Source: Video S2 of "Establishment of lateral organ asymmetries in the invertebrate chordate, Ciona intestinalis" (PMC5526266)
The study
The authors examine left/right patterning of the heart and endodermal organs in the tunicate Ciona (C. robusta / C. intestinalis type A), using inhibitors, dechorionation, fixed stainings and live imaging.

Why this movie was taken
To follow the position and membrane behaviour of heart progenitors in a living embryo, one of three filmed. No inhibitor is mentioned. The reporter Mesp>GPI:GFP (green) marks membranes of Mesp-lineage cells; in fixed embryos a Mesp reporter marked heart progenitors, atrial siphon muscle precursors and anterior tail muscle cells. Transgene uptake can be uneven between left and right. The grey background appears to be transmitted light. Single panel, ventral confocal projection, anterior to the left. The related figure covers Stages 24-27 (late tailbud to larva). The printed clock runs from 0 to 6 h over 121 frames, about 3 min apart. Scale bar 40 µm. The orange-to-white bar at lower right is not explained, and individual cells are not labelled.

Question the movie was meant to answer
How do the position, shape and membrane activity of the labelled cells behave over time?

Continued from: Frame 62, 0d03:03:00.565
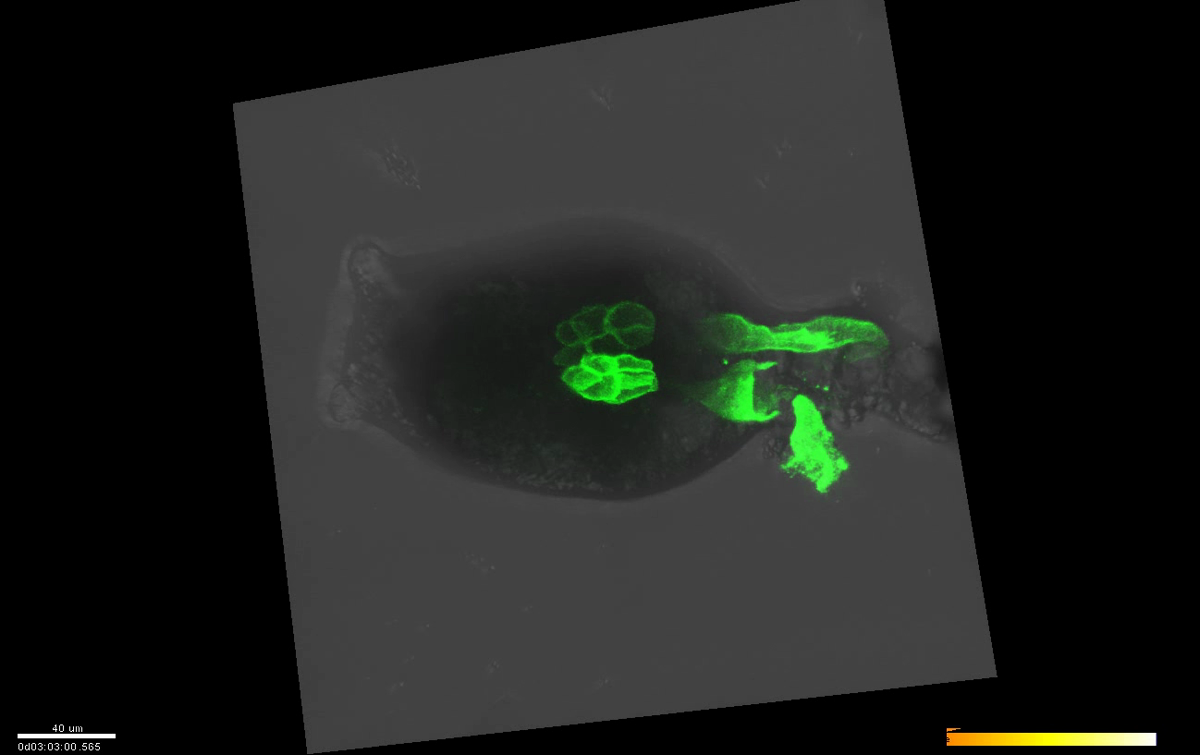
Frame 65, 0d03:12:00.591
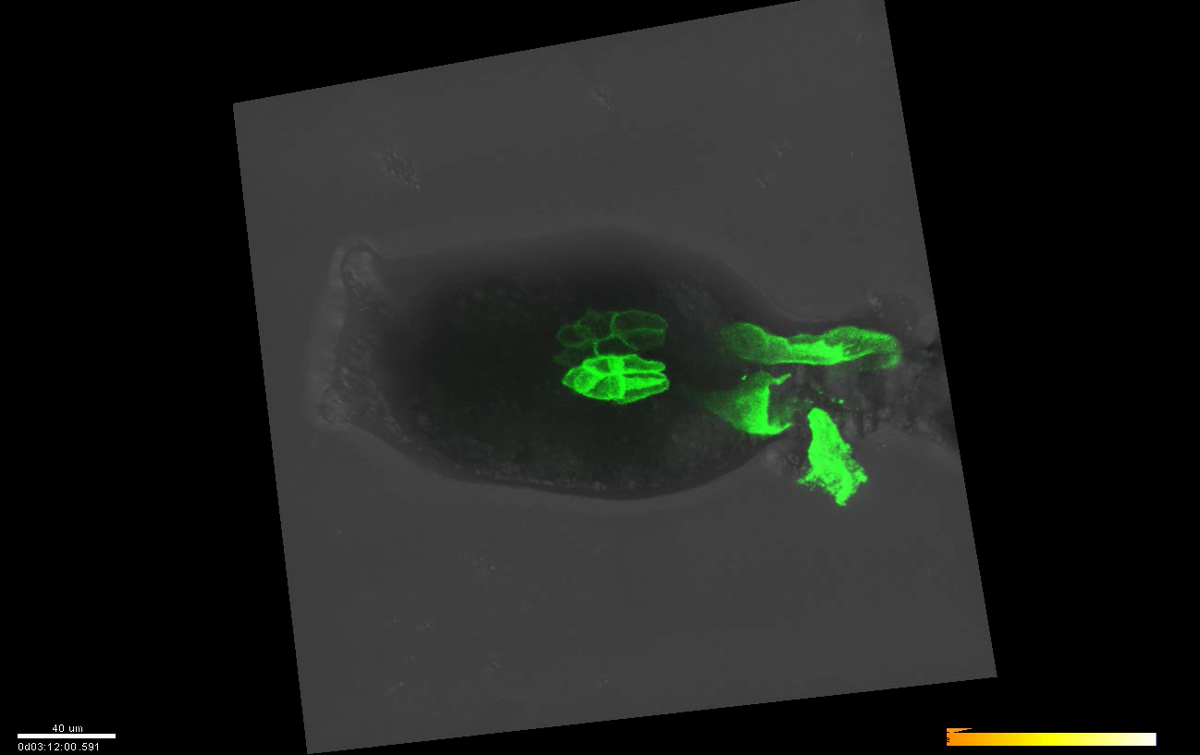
The left heart group has now joined the right in stretching toward the tail, so the difference seen earlier was largely a delay of under 10 min. Its rear lateral cell stays round until about 186 min, then flattens beside its neighbour, and by 192 min the two lie as parallel, elongated cells with a straightened boundary between them. That boundary was already present as a curve, so no division is needed; my suggestion that this cell was preparing for mitosis now looks wrong.

Both groups lengthen rearward by about 5 µm to roughly 43–45 µm, with their front edges nearly fixed. The tail base shifts back by a similar distance, while the papillae move forward and the trunk narrows. Matched stretching on both sides strengthens the case for pulling by the elongating body, although coordinated rearward crawling would look alike.

The right group's rear fingers remain blunt and notched. No thin protrusions or clear mixing across the midline are visible.

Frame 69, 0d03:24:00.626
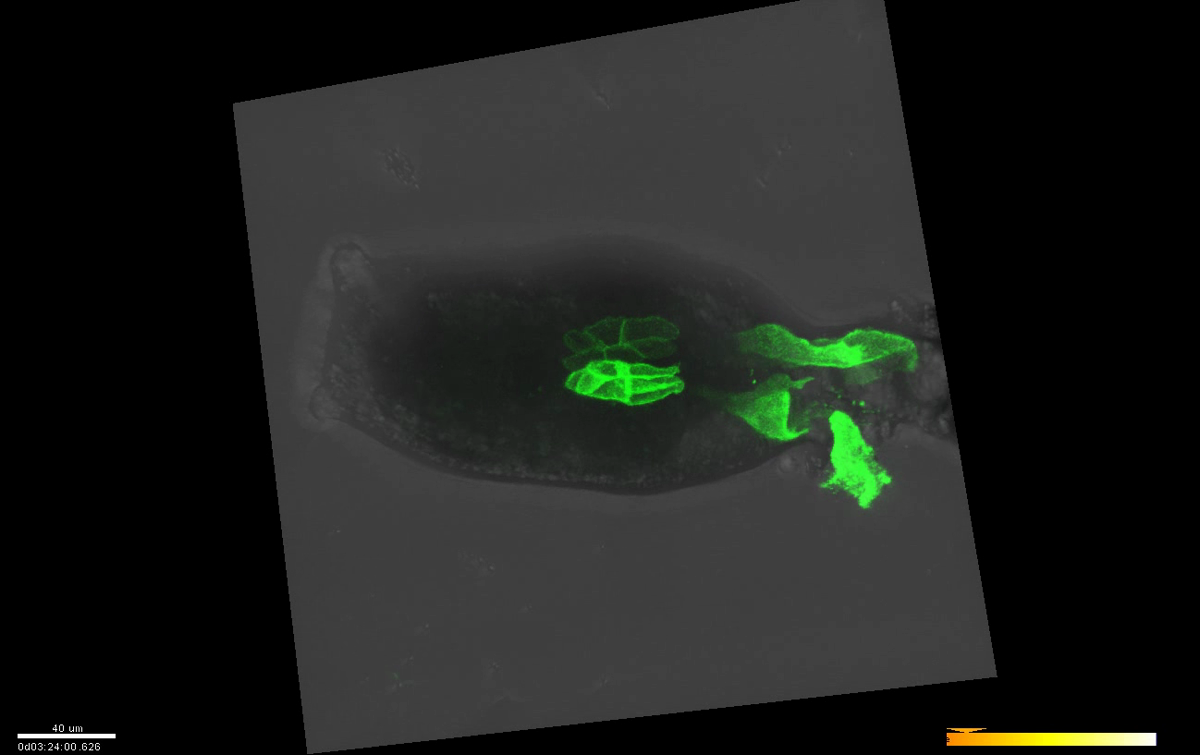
Both heart groups keep lengthening and narrowing with the trunk, without a visible division. The right group grows from about 44 to 49 µm while thinning from roughly 21 to 18 µm. Its bright crosswise boundary shifts tailward, and the cells ahead of it lengthen about as much as those behind. This spread of strain fits stretching by the surrounding body better than crawling by rear cells alone. The tail base moves 6–8 µm backward, the papillae advance about 5 µm and the trunk narrows, so body elongation remains the likely driver.

By 204 min, however, the right group's two rear fingers taper to small, knob-like tips with a clearer cleft between them. These may be short protrusions, or simply cell ends drawn out under tension; no thin filopodium-like extensions are resolved.

The left group lengthens less, and its front edge drifts about 3 µm tailward. Its cells keep their neighbours, and the two groups stay close at the midline without clear mixing.

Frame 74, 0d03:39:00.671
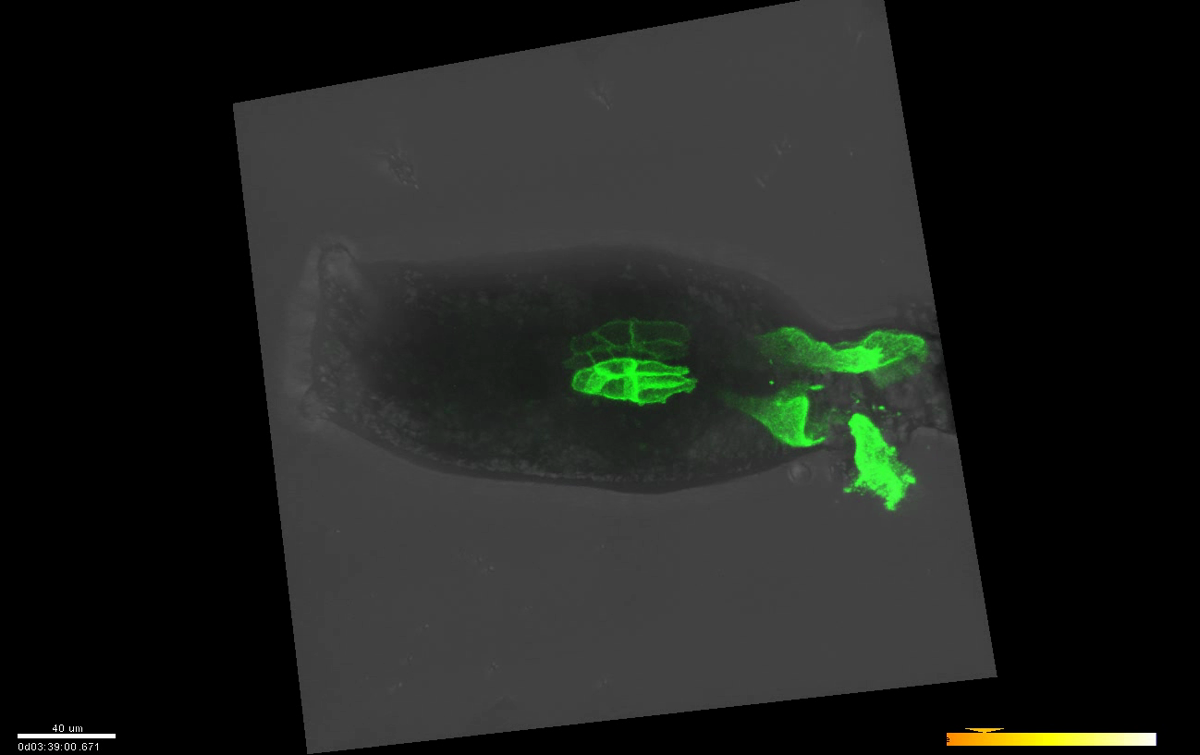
The left heart lineage has resumed dividing at the midline: its front medial cell, a likely first heart precursor, swells at about 207 min and by 213 min a new crosswall splits it, leaving a short cell in the medial row. That is a little over three hours after this cell formed. The reporter is faint there, so its rear sister's state is uncertain. The right group shows no matching partition.

The heart groups stretch more slowly and are carried tailward along with the trunk. The right group gains only about 2–3 µm, to roughly 50 µm, without clear narrowing. Its front edge drifts back about 2 µm, while its crosswise boundary and rear edge move about 5 µm. The left group's matching boundary shifts similarly, so both sides are probably carried by the same tissue movement.

The right group's rear outline becomes more irregular. By about 210 min its lateral finger is smoother, but by 216–219 min it carries small, jagged lobes, and a tiny bump shows on the lateral flank at 207 and again at 213 min. Such changing shapes favour short, active protrusions over simple drawing-out, and they sit on the lateral cells, the likely siphon muscle precursors, though near the resolution limit.

The left muscle's front moves back farther than its rear, so it shortens and kinks, probably because the tail base is pressing against a stump that extends less.

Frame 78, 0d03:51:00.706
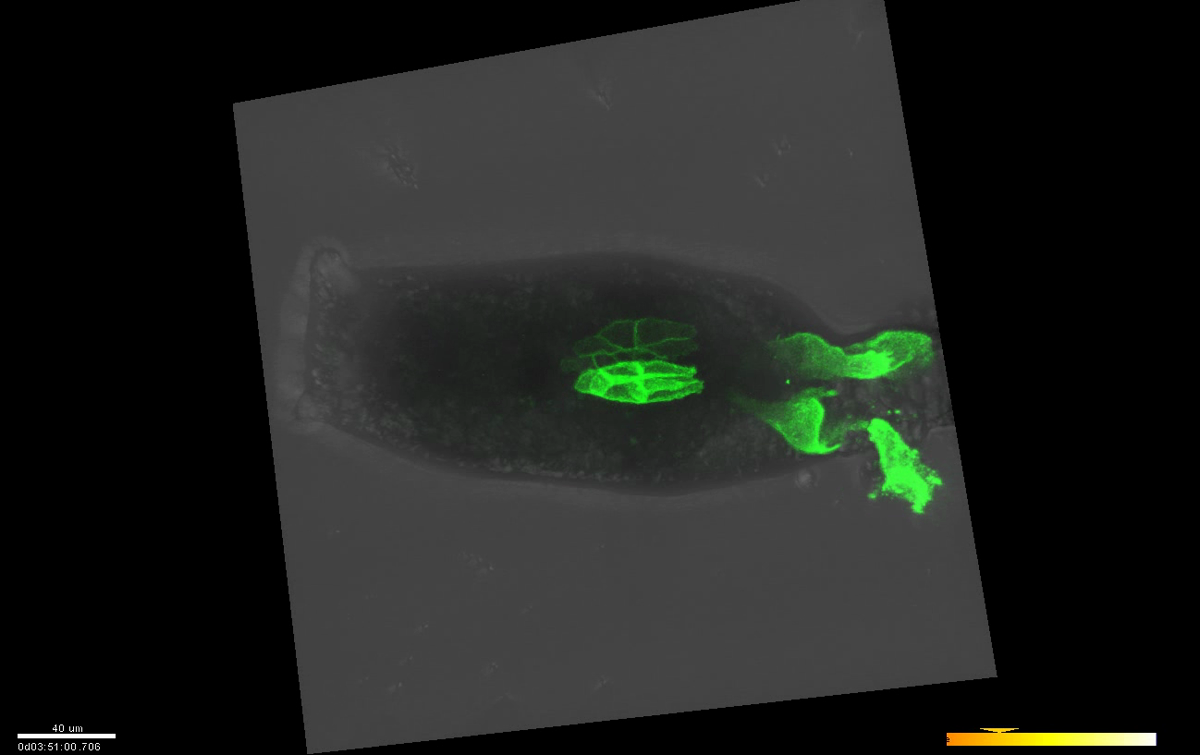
The heart groups are still being drawn tailward, but slowly, and their cells are changing shape more than position. The right group lengthens only 1–2 µm, to about 53 µm, and narrows slightly. Its crosswise boundary shifts back about 3 µm and becomes more oblique and staggered, so cell contacts are probably remodelling as the group draws into a slimmer spindle. No new partition is clear. The left group's matching boundary moves less, weakening my idea that both sides are simply carried together.

The right lateral finger loses its jagged lobes by 222–225 min and ends as a tapered tip with small, changing irregularities, while its flank smooths. This fits short-lived protrusive activity, though it remains near the resolution limit. No long protrusions or mixing appear.

The papillae advance about 5 µm. The left muscle now moves back as a unit with its kink retained, so compression is not increasing, while the right muscle's hooked rear corner is drawn out toward the stump.

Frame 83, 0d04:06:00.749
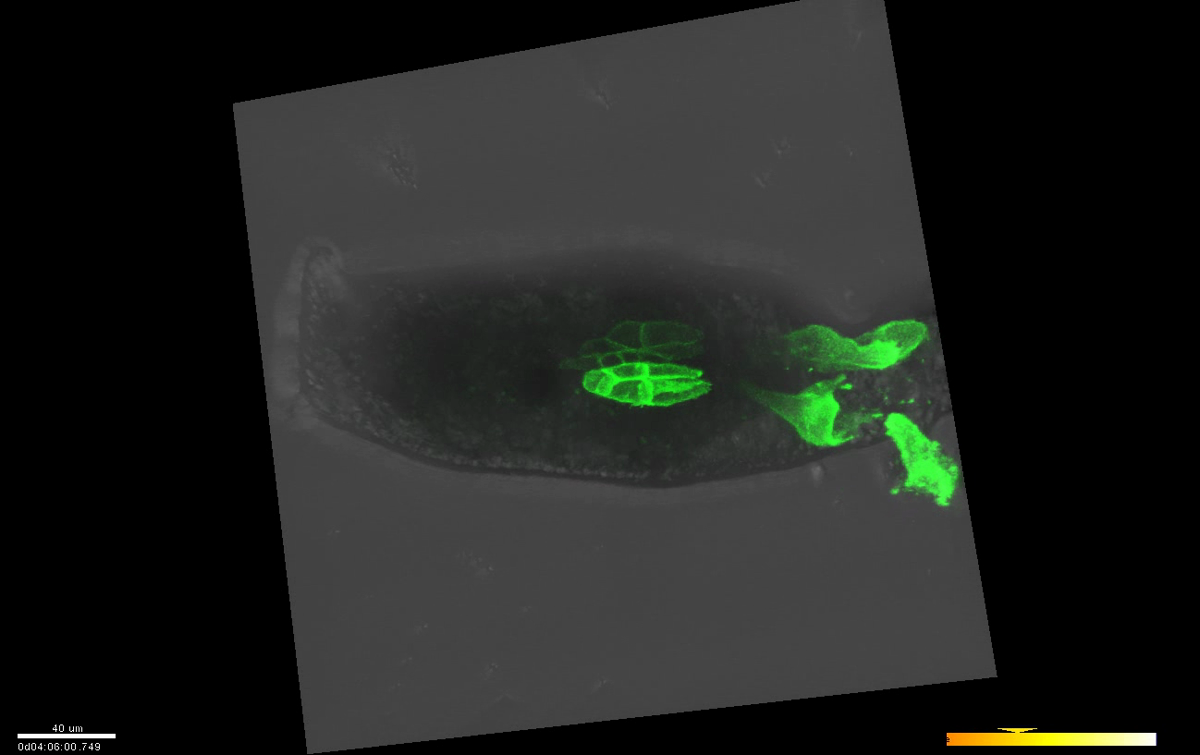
The heart groups have nearly stopped lengthening and are now mostly carried tailward with their cell arrangement intact. The right group stays about 52 µm long as both its front and rear edges move back roughly 3 µm. The left group moves by a similar amount, restoring some support for shared tissue transport, which I had weakened in the last note. No new partition or mixing is visible.

The right group's contacts remain clear, and its two rear fingers are separated by a narrow, well-defined cleft. Their tips still change slightly but grow no long protrusions. This suggests that adhesion is holding the cells in a stable spindle, with any membrane activity confined to small tip irregularities, though tension is not measured here.

The papillae advance about 2–3 µm and the trunk narrows slightly, so body elongation continues slowly. The left muscle's front moves back while its rear hardly does, so compression may be resuming. Reporter-positive specks behind the right muscle become more evident, probably membrane debris from the injury.

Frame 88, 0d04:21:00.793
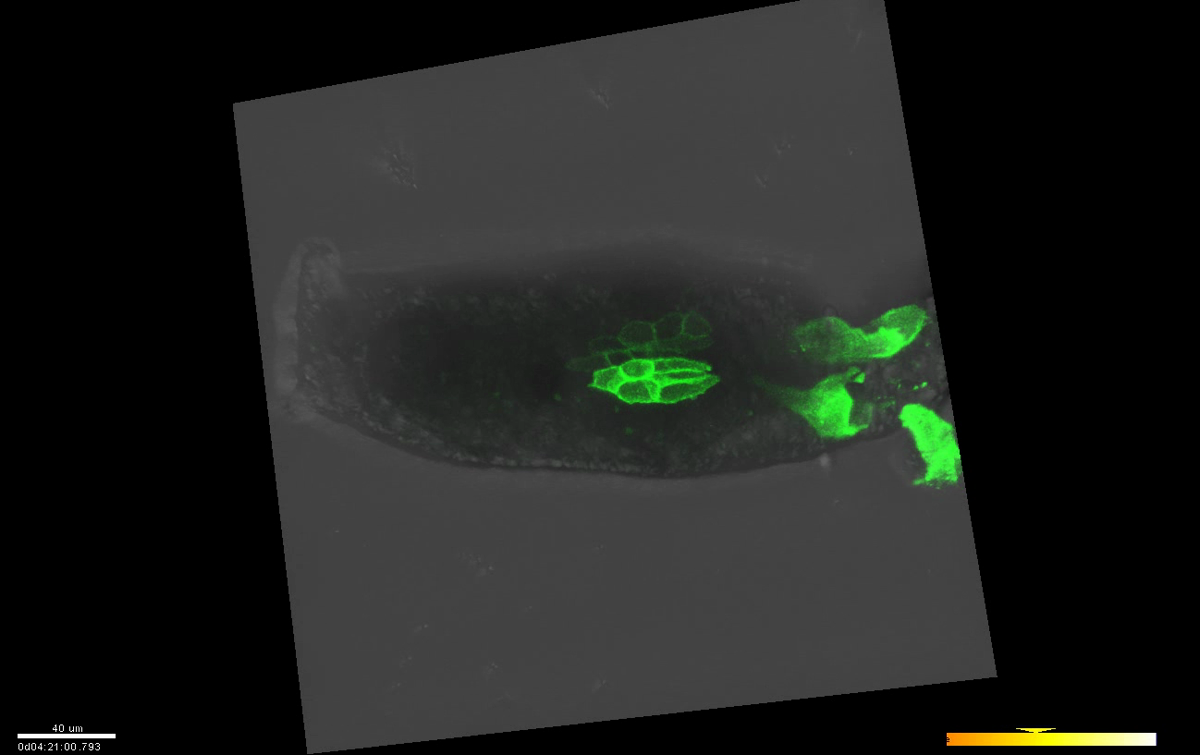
The left lateral group has resumed dividing. Its rear lateral cell is elongated at first, rounds into an oval by about 252 min, and by 258 min a new partition splits it. Three rounded outlines now line the lateral edge where there were two. The daughters look similar in size, and their mother was set aside laterally by the division near 126 min, so this is probably a siphon muscle precursor dividing about 2 h 10 min later. Neither fate is marked, and the front lateral cell shows no partition yet.

The right group is remodelling internally while its length hardly changes. Its straight crosswise boundary bends as the two cells ahead of it, a medial one and a lateral one, become smooth ovals, and its front tip becomes pointed. These cells could be rounding for mitosis, though shifting contacts could look alike; the stable arrangement I described last time was therefore brief.

Both groups still drift tailward by about 3 µm, without long protrusions or mixing. The damaged tissue moves farther outward, probably still being shed.

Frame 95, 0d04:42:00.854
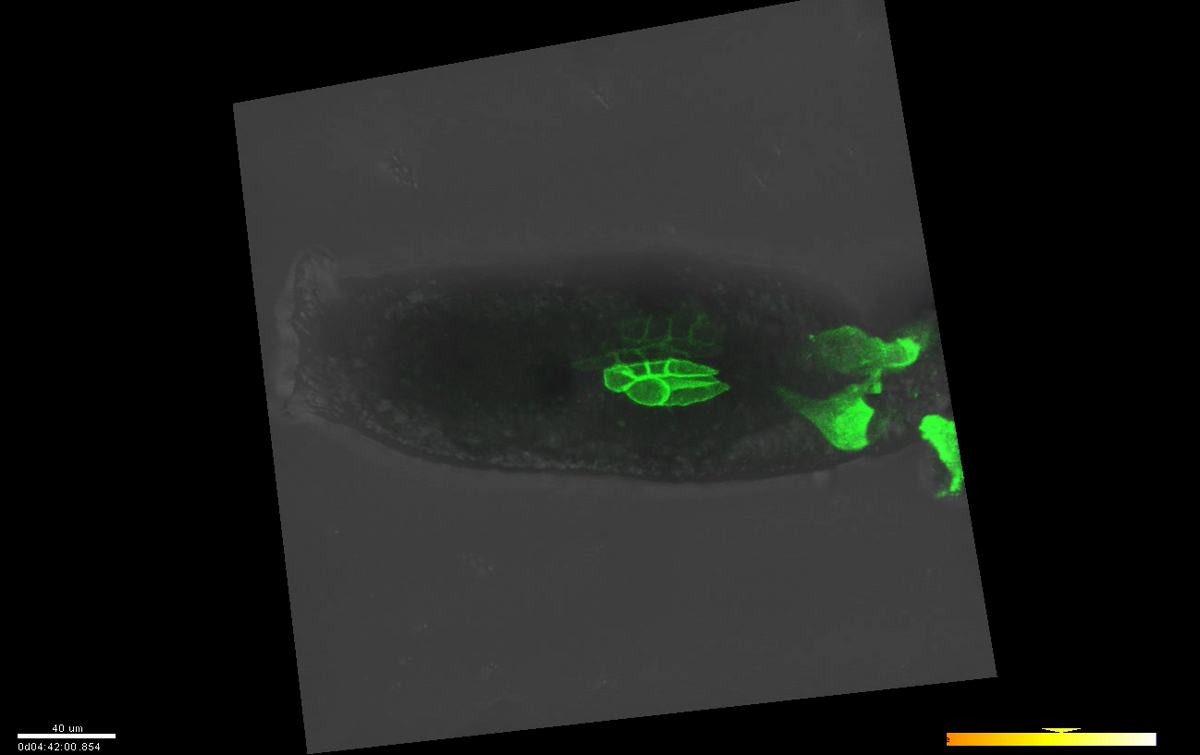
The heart lineage is dividing on both sides again. In the right group, the medial of the two ovals divides: by 267 min a crosswise partition stands where it lay, and two short cells then sit in a row between a front cell and the long rear finger. By its position next to the midline this is probably a first heart precursor, dividing about 3 h 25 min after it formed and nearly an hour after its left counterpart. The lateral oval instead enlarges in outline from about 15 to 18 µm and rounds further, without a partition; it is probably preparing for mitosis and, by its position, could be a siphon muscle precursor.

On the left, the front lateral cell divides at about 264 min, only 6 min after its rear sister, and the lateral row then shows three crosswalls, although the reporter is faint there.

The right front tip rounds off and moves back about 5 µm, slightly shortening the group, while the rear fingers stay tapered without long protrusions. The muscle fronts shift tailward too, so carriage with the trunk probably continues.

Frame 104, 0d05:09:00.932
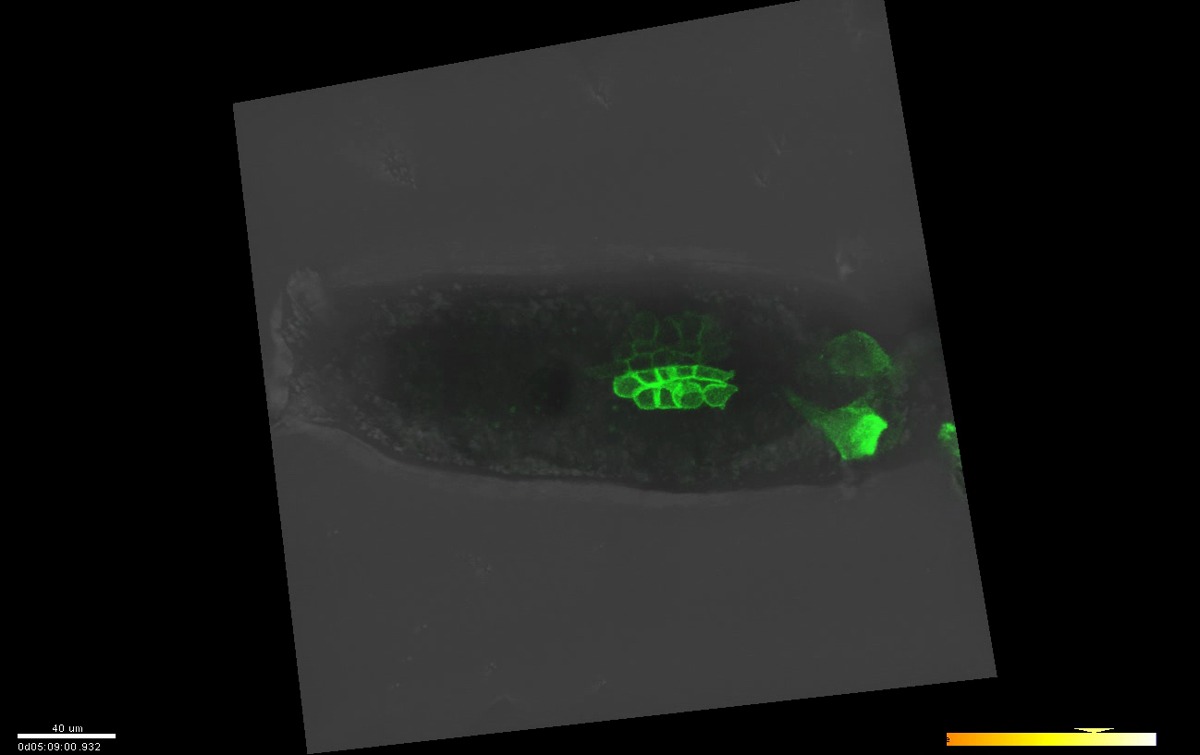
The right lateral cells, probably siphon muscle precursors, are now dividing one after the other. The swollen front lateral oval, which I suspected was preparing for mitosis, stays whole until about 288 min and is split into two small round cells by 291 min. Its rear sister remains a long finger until about 306 min, then gives two rounded cells by 309 min, leaving a lateral row of four.

The front cell trails its left counterpart by about 27 min and the rear cell by about 51 min, and both follow the right's previous round by about 2 h 15–20 min, so the sides keep similar cycles. On the right the front cell goes first, whereas the left's rear cell did, so the order is not fixed front to back.

The right medial finger also shortens and rounds by 291 min and is split by 294 min, probably the second first heart precursor dividing. The group now shows about ten cells: four lateral, four medial, a round one at the front and a thin one between the rows. That matches the four siphon muscle and six heart precursors counted per side in 20 h larvae (PMC3849182), though no fate is marked here. The group stays about 51 µm long while drifting 4 µm tailward, so cell number rises without lengthening it.

The left muscle loses its rear arm and dims, through retraction, shedding or a move out of focus.

